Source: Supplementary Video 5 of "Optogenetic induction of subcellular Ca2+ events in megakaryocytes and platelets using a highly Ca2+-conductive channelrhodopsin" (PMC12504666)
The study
The authors use ChR2 XXM2.0, a blue-light-gated channelrhodopsin variant that conducts calcium, fused to EYFP. They made a mouse line that expresses it in megakaryocytes and platelets (Pf4-Cre) and test how these cells respond to light.

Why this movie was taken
It tests whether light can be used to manipulate platelets, which have no nucleus. Platelets expressing ChR2 XXM2.0-EYFP (the text describes homozygous transgenic mice) were spread on fibrinogen for 30 min with a low dose of thrombin, then illuminated for 10 min. Three panels show the same field: left, greyscale transmitted light (unlabelled); middle, Annexin V (red), which binds phosphatidylserine exposed on the outer membrane; right, anti-P-selectin antibody (magenta), which marks P-selectin exposed on the surface. The blue dashed rectangle, over the upper part of the field, marks the illuminated area; the lower part is not illuminated. Scale bar 10 µm. No clock is printed and the frame interval is not stated.

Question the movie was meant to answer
Do the Annexin V and P-selectin signals on spread platelets change during the recording, and if so when and where in the field?

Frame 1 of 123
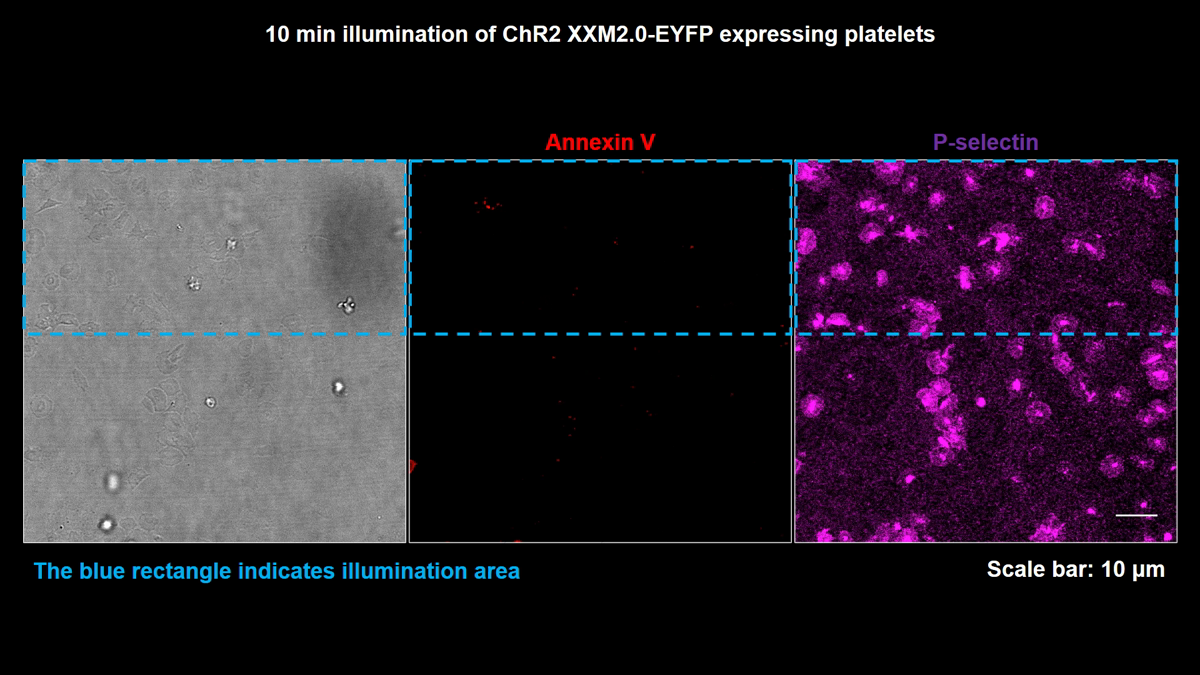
These are mouse platelets, anucleate cell fragments that have settled on fibrinogen, gripped it through integrin αIIbβ3 and flattened, so that many are barely visible in transmitted light. From other work, modest activation by thrombin raises calcium and drives alpha-granules to fuse with the plasma membrane, placing P-selectin on the surface. Exposing phosphatidylserine usually takes a higher, sustained calcium rise: flippases normally hold this lipid in the inner leaflet, until calcium opens the scramblase TMEM16F and the platelet becomes a procoagulant surface for clotting factors. ChR2 XXM2.0 offers a way to admit calcium with light, without a receptor agonist, and the unlit lower field serves as an internal control.

At the start, the platelets are activated and secreted but mostly not procoagulant. P-selectin already marks discs and compact clusters in both halves, so thrombin and adhesion, rather than the patterned light, probably account for this release. Annexin V is nearly absent from those same cells: only scattered puncta, one small group within the light zone and a patch at the edge of the unlit half bind it, perhaps microvesicles or a few damaged platelets. That leaves much room for phosphatidylserine to rise, but less for P-selectin.

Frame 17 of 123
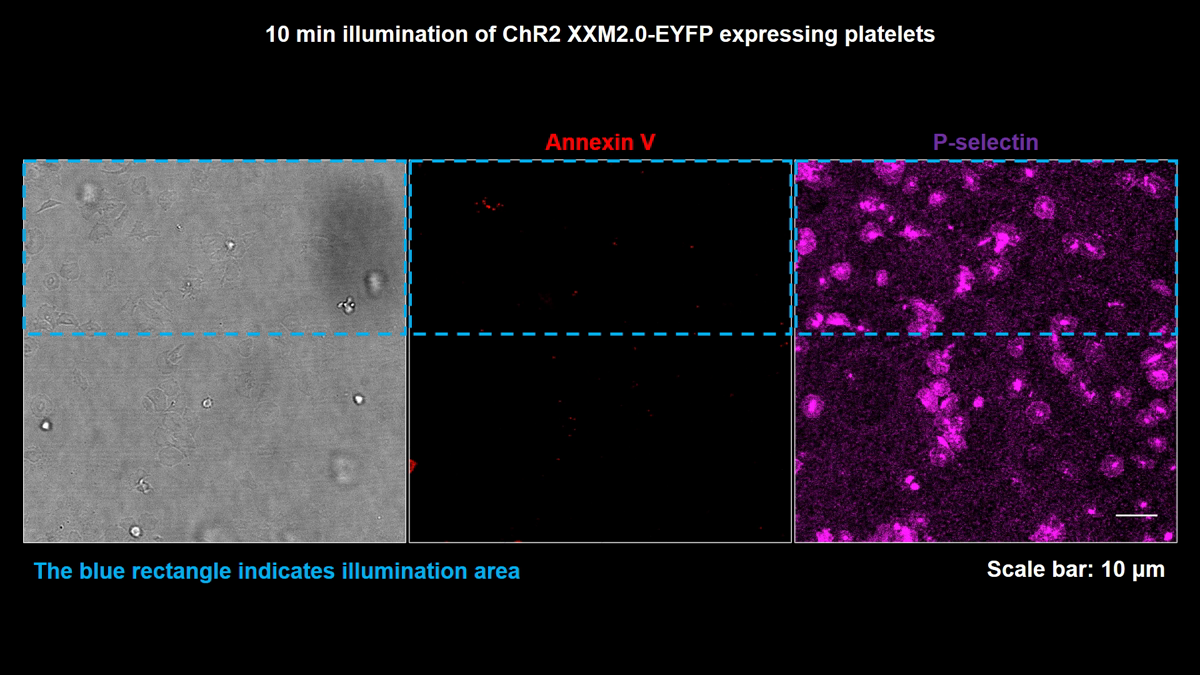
One platelet in the lit half takes the first step towards a procoagulant surface, while the rest of the field holds the state it started in. In the clump about 8 µm inside the light boundary, Annexin V grows from a bare trace to a faint patch with the outline of a whole cell; no spread platelet in the unlit half does the same. This is probably the first cell in which calcium entering through ChR2 XXM2.0 reaches the level that activates scramblase, but one faint cell is weak evidence for a light effect. P-selectin on the adherent cells is essentially steady on each side of the boundary.

The other visible changes come from single platelets still joining the surface. In the unlit half, a round, refractile platelet drifts in, stops and becomes granular and less refractile; a second compact P-selectin spot then appears where it landed. It probably brought P-selectin already exposed by thrombin, or secreted on contact, and light is not needed to explain it. In the lit half, a granular platelet loses contrast as it flattens, consistent with spreading on fibrinogen. The Annexin V puncta beside it draw together and brighten slightly, perhaps local phosphatidylserine exposure.

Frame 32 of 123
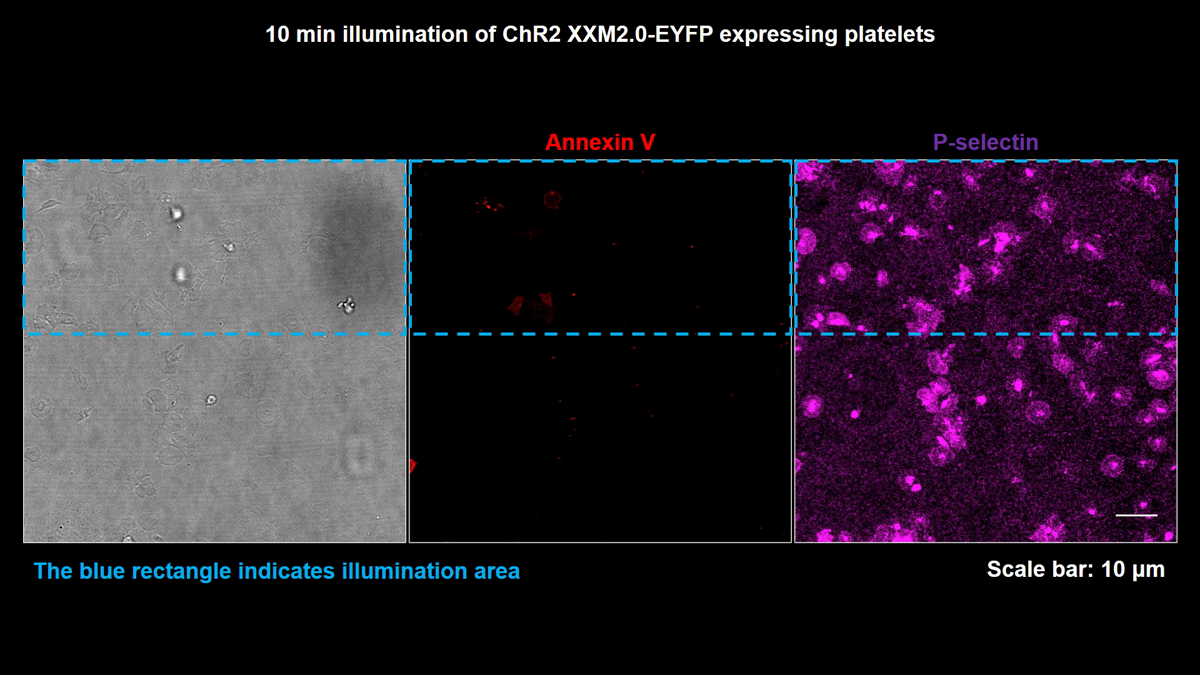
The procoagulant response is gathering in the lit half: about five platelets now expose phosphatidylserine, three clearly and two faintly. In the clump just inside the light boundary, the first responder brightens, a neighbour joins it, and the large platelet between them follows faintly. Nearer the far edge of the lit zone, Annexin V outlines a fourth and begins to show on a small fifth. The outlines cover whole cells, unlike the earlier puncta, and no comparable cell appears in the unlit half. This is consistent with calcium entering through ChR2 XXM2.0 and opening TMEM16F, though calcium is not shown and five cells are few. The staggered onset probably reflects differences in channel level, calcium clearance or thrombin priming.

In the fourth platelet, compact P-selectin gives way to a fainter ring just before Annexin V becomes visible there, and refractile granules gather inside the cell. Its membrane is probably rounding or ballooning and redistributing existing P-selectin, rather than secreting more. Elsewhere, P-selectin stays largely steady. In the unlit half, another drifting platelet settles and a new P-selectin spot appears at its landing site, so light is still not needed for that.

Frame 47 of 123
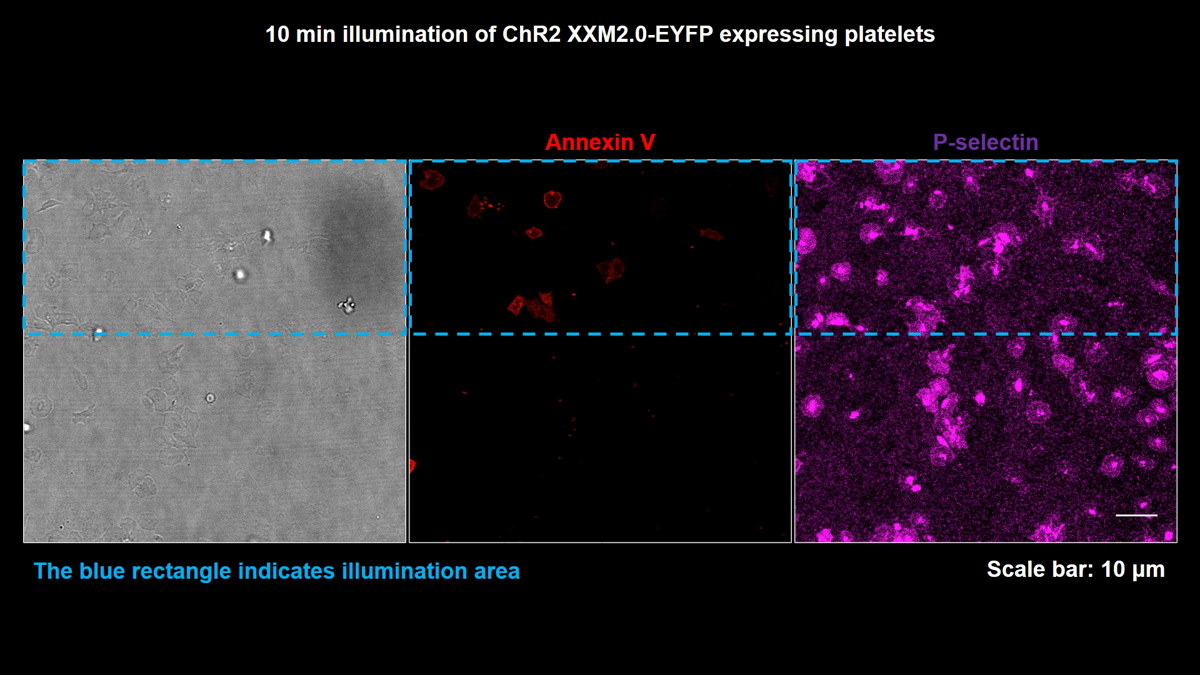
Phosphatidylserine exposure is now spreading from platelet to platelet, only within the lit half. Clearly Annexin V-positive cells rise from three to about eleven, with one or two more just detectable: a small platelet near the ringed one, another at the far corner of the zone, a pair of well-spread ones and others join one by one, while the earlier ones keep brightening. The unlit half still shows only puncta and its original edge patch, which strengthens the case for light-driven calcium entry and scrambling. Blue-light damage without the channel remains possible, since no channel-free platelets are shown.

Many responders lie apart among silent neighbours, so each platelet probably crosses its own calcium threshold rather than following a spreading signal. The slow brightening may reflect both lipid scrambling and Annexin V binding. One new responder borders the original puncta, which may be vesicles or membrane fragments beside it.

P-selectin shows no matching rise in either half, so this response is largely separate from new alpha-granule release.

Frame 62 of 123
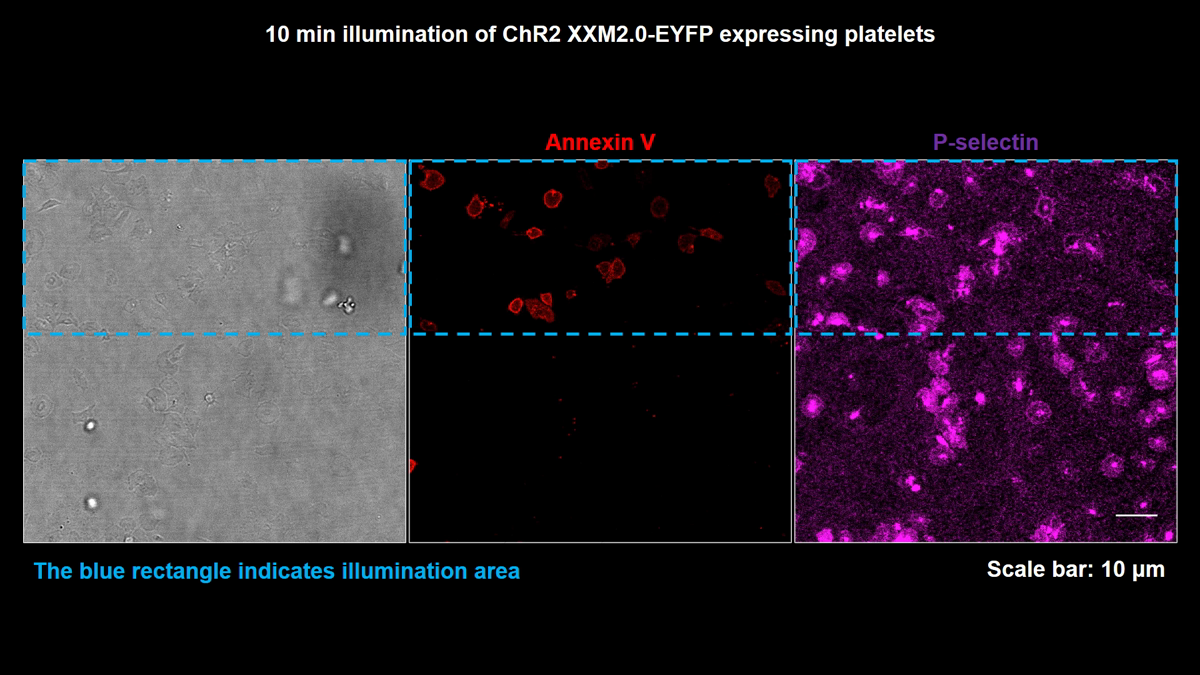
The procoagulant response is now recruiting platelets across much of the lit half, still one at a time. Clearly Annexin V-positive cells rise from about eleven to about nineteen: faint outlines appear between and beyond the earlier responders, including one just inside the light boundary, while the first cells keep brightening, especially at their rims. Phosphatidylserine exposure therefore lasts in each cell and spreads through the population. The unlit half gains no positive platelet, only keeping its puncta and edge patch, so a diffusing agonist seems unlikely and light-driven calcium entry remains the best explanation.

P-selectin changes its arrangement rather than rising. In at least two new responders, a P-selectin disc or cluster loosens into a fainter ring or diffuse patch after Annexin V appears. Responding cells have lost about a fifth of their P-selectin signal, while unlit platelets have kept nearly all of theirs, which argues against general bleaching. Calcium-activated calpain may be loosening the cytoskeleton beneath the membrane and letting P-selectin disperse, though shedding, or membrane lifting out of focus as the cell rounds up, could also dim it. One refractile platelet settles on the light boundary and a compact P-selectin spot appears there, without Annexin V.

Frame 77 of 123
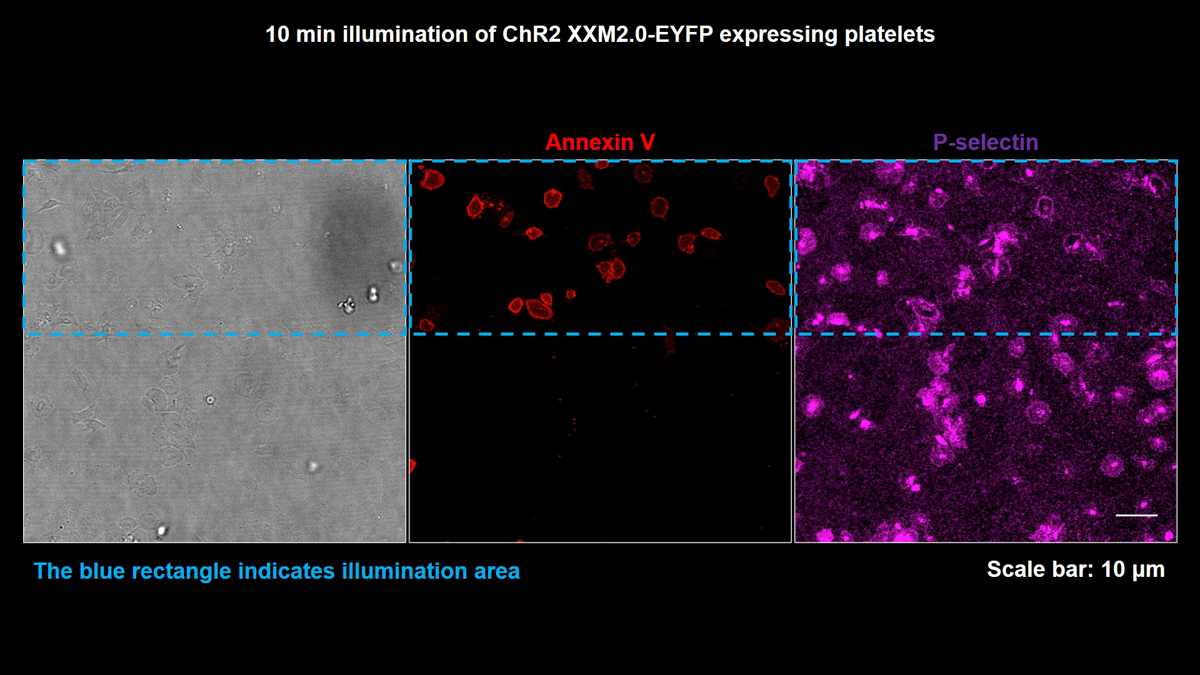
The procoagulant response is both widening and deepening at a steady rate. About seven platelets become newly detectable and the clear responders rise from about nineteen to about twenty-seven, while most established cells brighten and keep clear rims. Phosphatidylserine exposure is therefore maintained or still growing in each cell, though slow Annexin V binding may contribute. Among the original puncta, Annexin V begins to fill in as a faint sheet, so they probably sat on a spread platelet rather than being only fragments beside one.

Annexin V also strengthens in two platelets at the light boundary, and the newer of them lies partly in the unlit side. It probably straddles the edge or receives scattered light; the rest of the unlit half stays essentially silent, which still fits local calcium entry better than a diffusing agonist.

P-selectin again rearranges: in the clump just inside the boundary, its diffuse patch resolves into a hollow outline as refractile granules gather inside the cell. That is consistent with the membrane doming up over the surface rather than more secretion. In the unlit half, a refractile platelet settles and flattens as another P-selectin spot appears there, so that gain again reflects arrival.

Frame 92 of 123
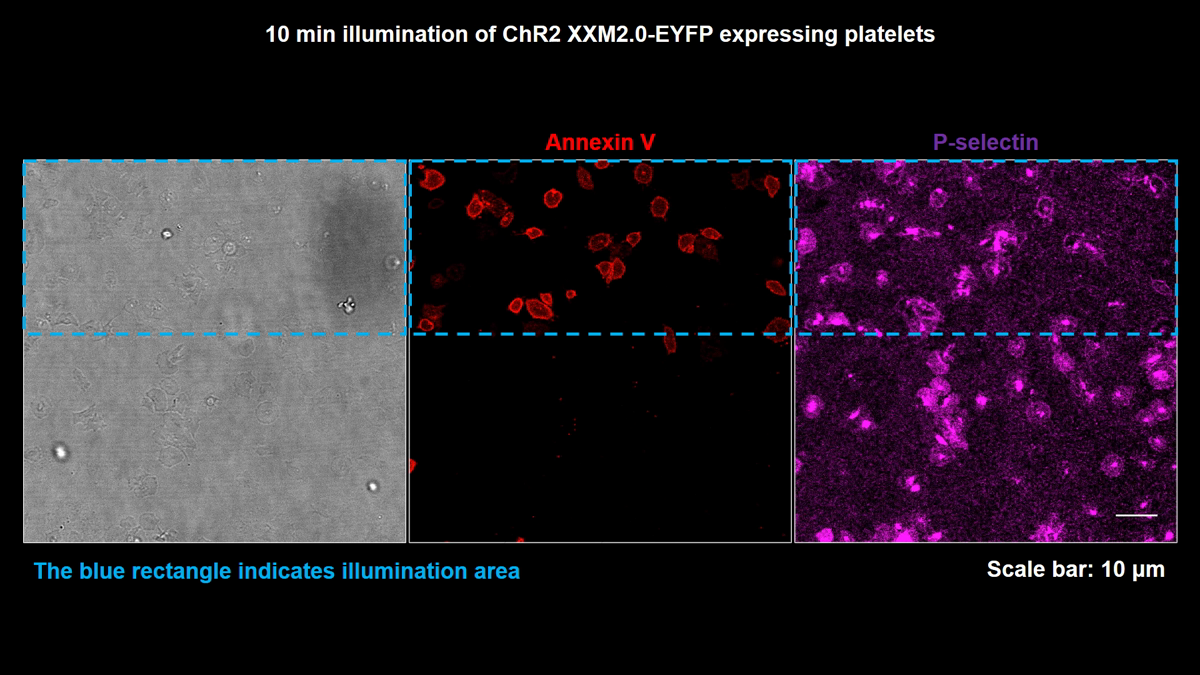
The procoagulant response is still recruiting platelets as fast as before: about ten become detectable, several beside strong responders, while established cells hold or brighten their rims and the sheet around the original puncta fills in. The late cells are probably those with less channel or stronger calcium clearance, needing longer light to open TMEM16F.

Two newcomers show the shape change that goes with this state. A pointed, spindle-shaped platelet with no detectable P-selectin holds its shape until Annexin V appears, then draws in its tips and rounds into a small sphere within a few frames. A refractile platelet drifting in the light swells into a pale ring with a dense granule at its edge, binds Annexin V and settles. Ballooning of this kind is known in procoagulant platelets on collagen and is attributed to salt and water entry (PMC6012506); here cations entering through the channel may drive it. The spindle also shows that prior P-selectin exposure is not required.

The platelet straddling the boundary brightens along its unlit part, and another appears faintly a few micrometres outside the light. Scattered light, or calcium spreading within a straddling cell, could explain these; the deeper unlit half stays essentially silent. P-selectin does not rise with this exposure: responders have lost about a quarter of theirs, unlit platelets only a few per cent.

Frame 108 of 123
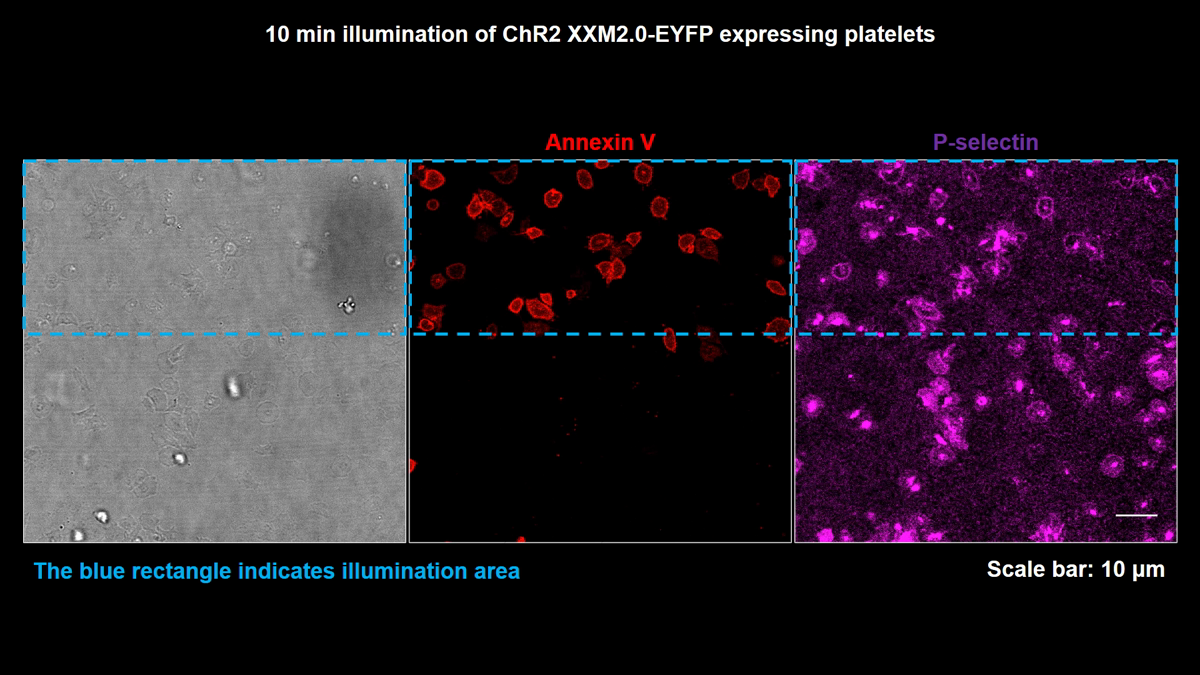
Late-responding platelets are now strengthening their procoagulant surface while recruitment continues at a lower rate. The faint cells at the lit half's outer edge and the spread ones beside strong responders gain clear Annexin V outlines, whereas the earliest cells gain only slightly, probably approaching their own limit of exposed phosphatidylserine or bound probe. About five more cells or patches become detectable. One lies where a platelet settled on the light boundary earlier, so that cell responded only long after landing. Because the late cells keep brightening, Annexin V over the lit half as a whole still climbs as fast as before.

In one late responder, a flat P-selectin disc thins to a ring as its Annexin V outline sharpens. This fits the earlier redistribution, although some local secretion cannot be excluded. A refractile platelet also lands and begins to spread within the light, bringing a bright P-selectin spot but no Annexin V, so landing and P-selectin exposure do not by themselves make a platelet procoagulant.

The platelet just outside the light also brightens, so its exposure is real and probably reflects scattered light, though a very short-range signal remains possible. Farther away, almost all adherent platelets stay negative; one, nearly 30 µm into the unlit half, becomes very faintly positive, perhaps through slow spontaneous or thrombin-driven exposure. Several refractile platelets drift through the unlit half without detectable Annexin V, which again argues against a long-range soluble trigger.

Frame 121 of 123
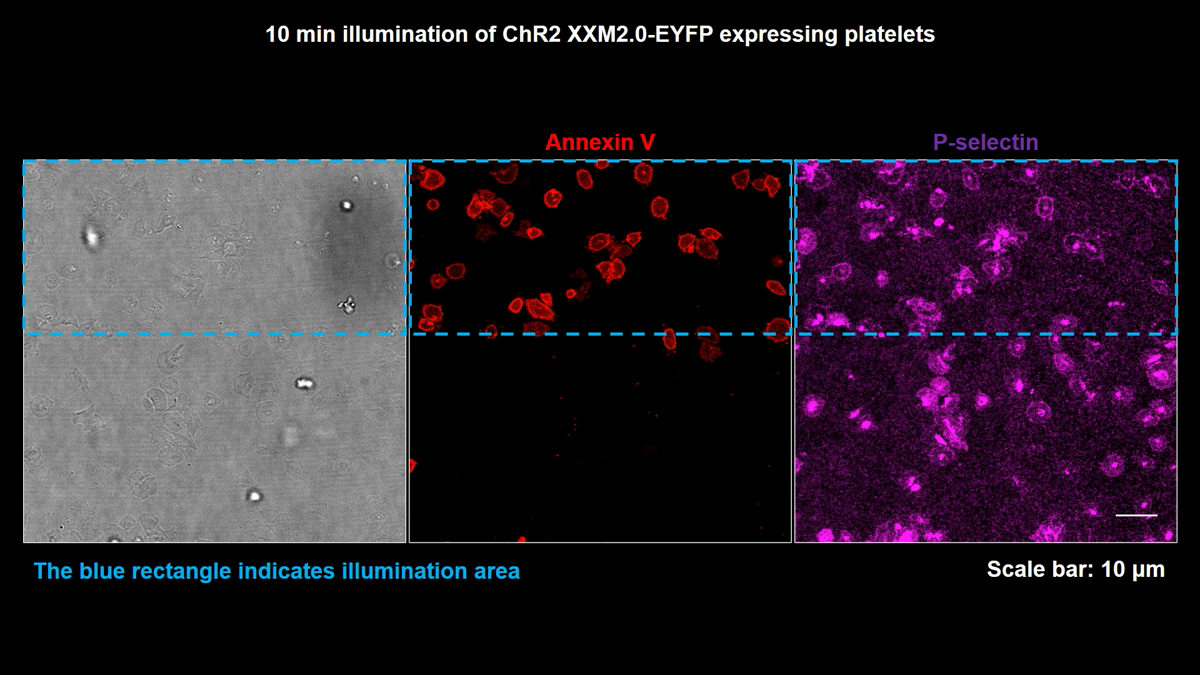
The procoagulant response has not levelled off: only its oldest members are near a plateau. The earliest platelets gain just a few per cent in Annexin V, but the late recruits fill in strongly, including the rounded former spindle, the spread cell between strong responders, those along the light boundary and the pair reaching just outside it. Annexin V over the lit half therefore keeps rising at almost the same rate, and one further lit platelet begins to show faintly. Phosphatidylserine stays exposed for as long as we watch, probably because calcium remains high enough to keep TMEM16F active and flippases suppressed. Whether it would persist in darkness is untested here.

Adherent platelets deeper in the unlit half remain essentially negative, apart from the single very faint one. Refractile platelets drift through both halves without detectable Annexin V; those crossing the light are probably exposed too briefly, or lie out of focus. The platelet that landed in the light spreads further and is still negative, as are several older P-selectin-bright neighbours.

P-selectin does not rise: responders have lost roughly a quarter of their starting signal, silent lit cells somewhat less and unlit cells under a tenth. Overall, light adds local, staggered phosphatidylserine exposure, mostly to platelets already displaying P-selectin. This is consistent with ChR2 XXM2.0 calcium entry, though channel-free platelets are needed to exclude a direct light effect.

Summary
These platelets, spread on fibrinogen after low-dose thrombin, begin activated: by frame 1 P-selectin marks their surface in both halves, so alpha-granule release preceded the visible light response. Annexin V is then nearly absent, as expected if flippases still keep phosphatidylserine inside. One lit platelet begins to bind Annexin V over its whole outline by frames 14–17. Clearly positive cells number three at frame 32 (with two fainter), about eleven at 47, nineteen at 62, twenty-seven at 77 and thirty-four at 92, including a few at the boundary. Early responders approach their own plateau, but the late ones keep filling in, so the total still rises at a nearly constant rate at the end. The likely chain is calcium entry through ChR2 XXM2.0, scrambling by TMEM16F and suppression of flippases; sustained high calcium has both effects in other work (PMC7062866). Calcium was not imaged here, but in a companion movie of a megakaryocyte with this channel, light roughly doubles the calcium-dye signal while an unlit neighbour barely changes. Each platelet seems to cross its own threshold, and several round up or balloon as they turn procoagulant. Times are frame numbers, because no clock is shown; illumination is stated as 10 min.

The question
Annexin V rises; P-selectin does not. Annexin V is sparse at frame 1, faint on one lit platelet by frame 17, outlines several by frame 32, then spreads through the lit half and has not levelled off by the end. The unlit half stays essentially negative apart from its original puncta and edge patches, a few platelets at or just beyond the boundary from about frame 67 onward, and one very faint cell nearly 30 µm away from about frame 100. P-selectin is present throughout on both sides. Responding platelets redistribute it and lose about a quarter of the signal; silent lit cells lose somewhat less and unlit cells under a tenth. New P-selectin spots, mostly in the unlit half, accompany arriving platelets. The movie clearly answers when and where the signals change. It only partly shows that the channel is the cause, because channel-free platelets are absent.

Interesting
1. P-selectin thins from a disc or cluster into a ring in several lit platelets, around the time Annexin V appears, and its signal falls. Calpain may be releasing the membrane from its cytoskeleton, the cell may be ballooning out of the focal plane, or P-selectin may be shed. I am fairly sure of the change, unsure of the cause; light-induced fading may add to it, since silent lit cells also dim. Test with calpain inhibitors, a membrane dye and 3D imaging; measuring shed P-selectin would check for loss.

2. P-selectin and phosphatidylserine come apart in both directions. Several P-selectin-bright lit platelets stay Annexin V-negative to the end, including one that lands in the light around frame 95, whereas a spindle-shaped platelet with no detectable P-selectin rounds up and binds Annexin V at frames 90–97. Prior secretion is therefore neither sufficient nor clearly required. Channel level or calcium clearance may set the threshold; that is a guess. Test by comparing EYFP, a red calcium indicator and Annexin V onset in each cell.

3. A few platelets at or just outside the light respond late. Scattered light is most likely, but a short-range signal is possible; confidence is low. The single faint cell far from the light suggests a slow background rate as well. Test by mapping the light profile, moving the boundary, adding apyrase or flow, and recording an unlit field.

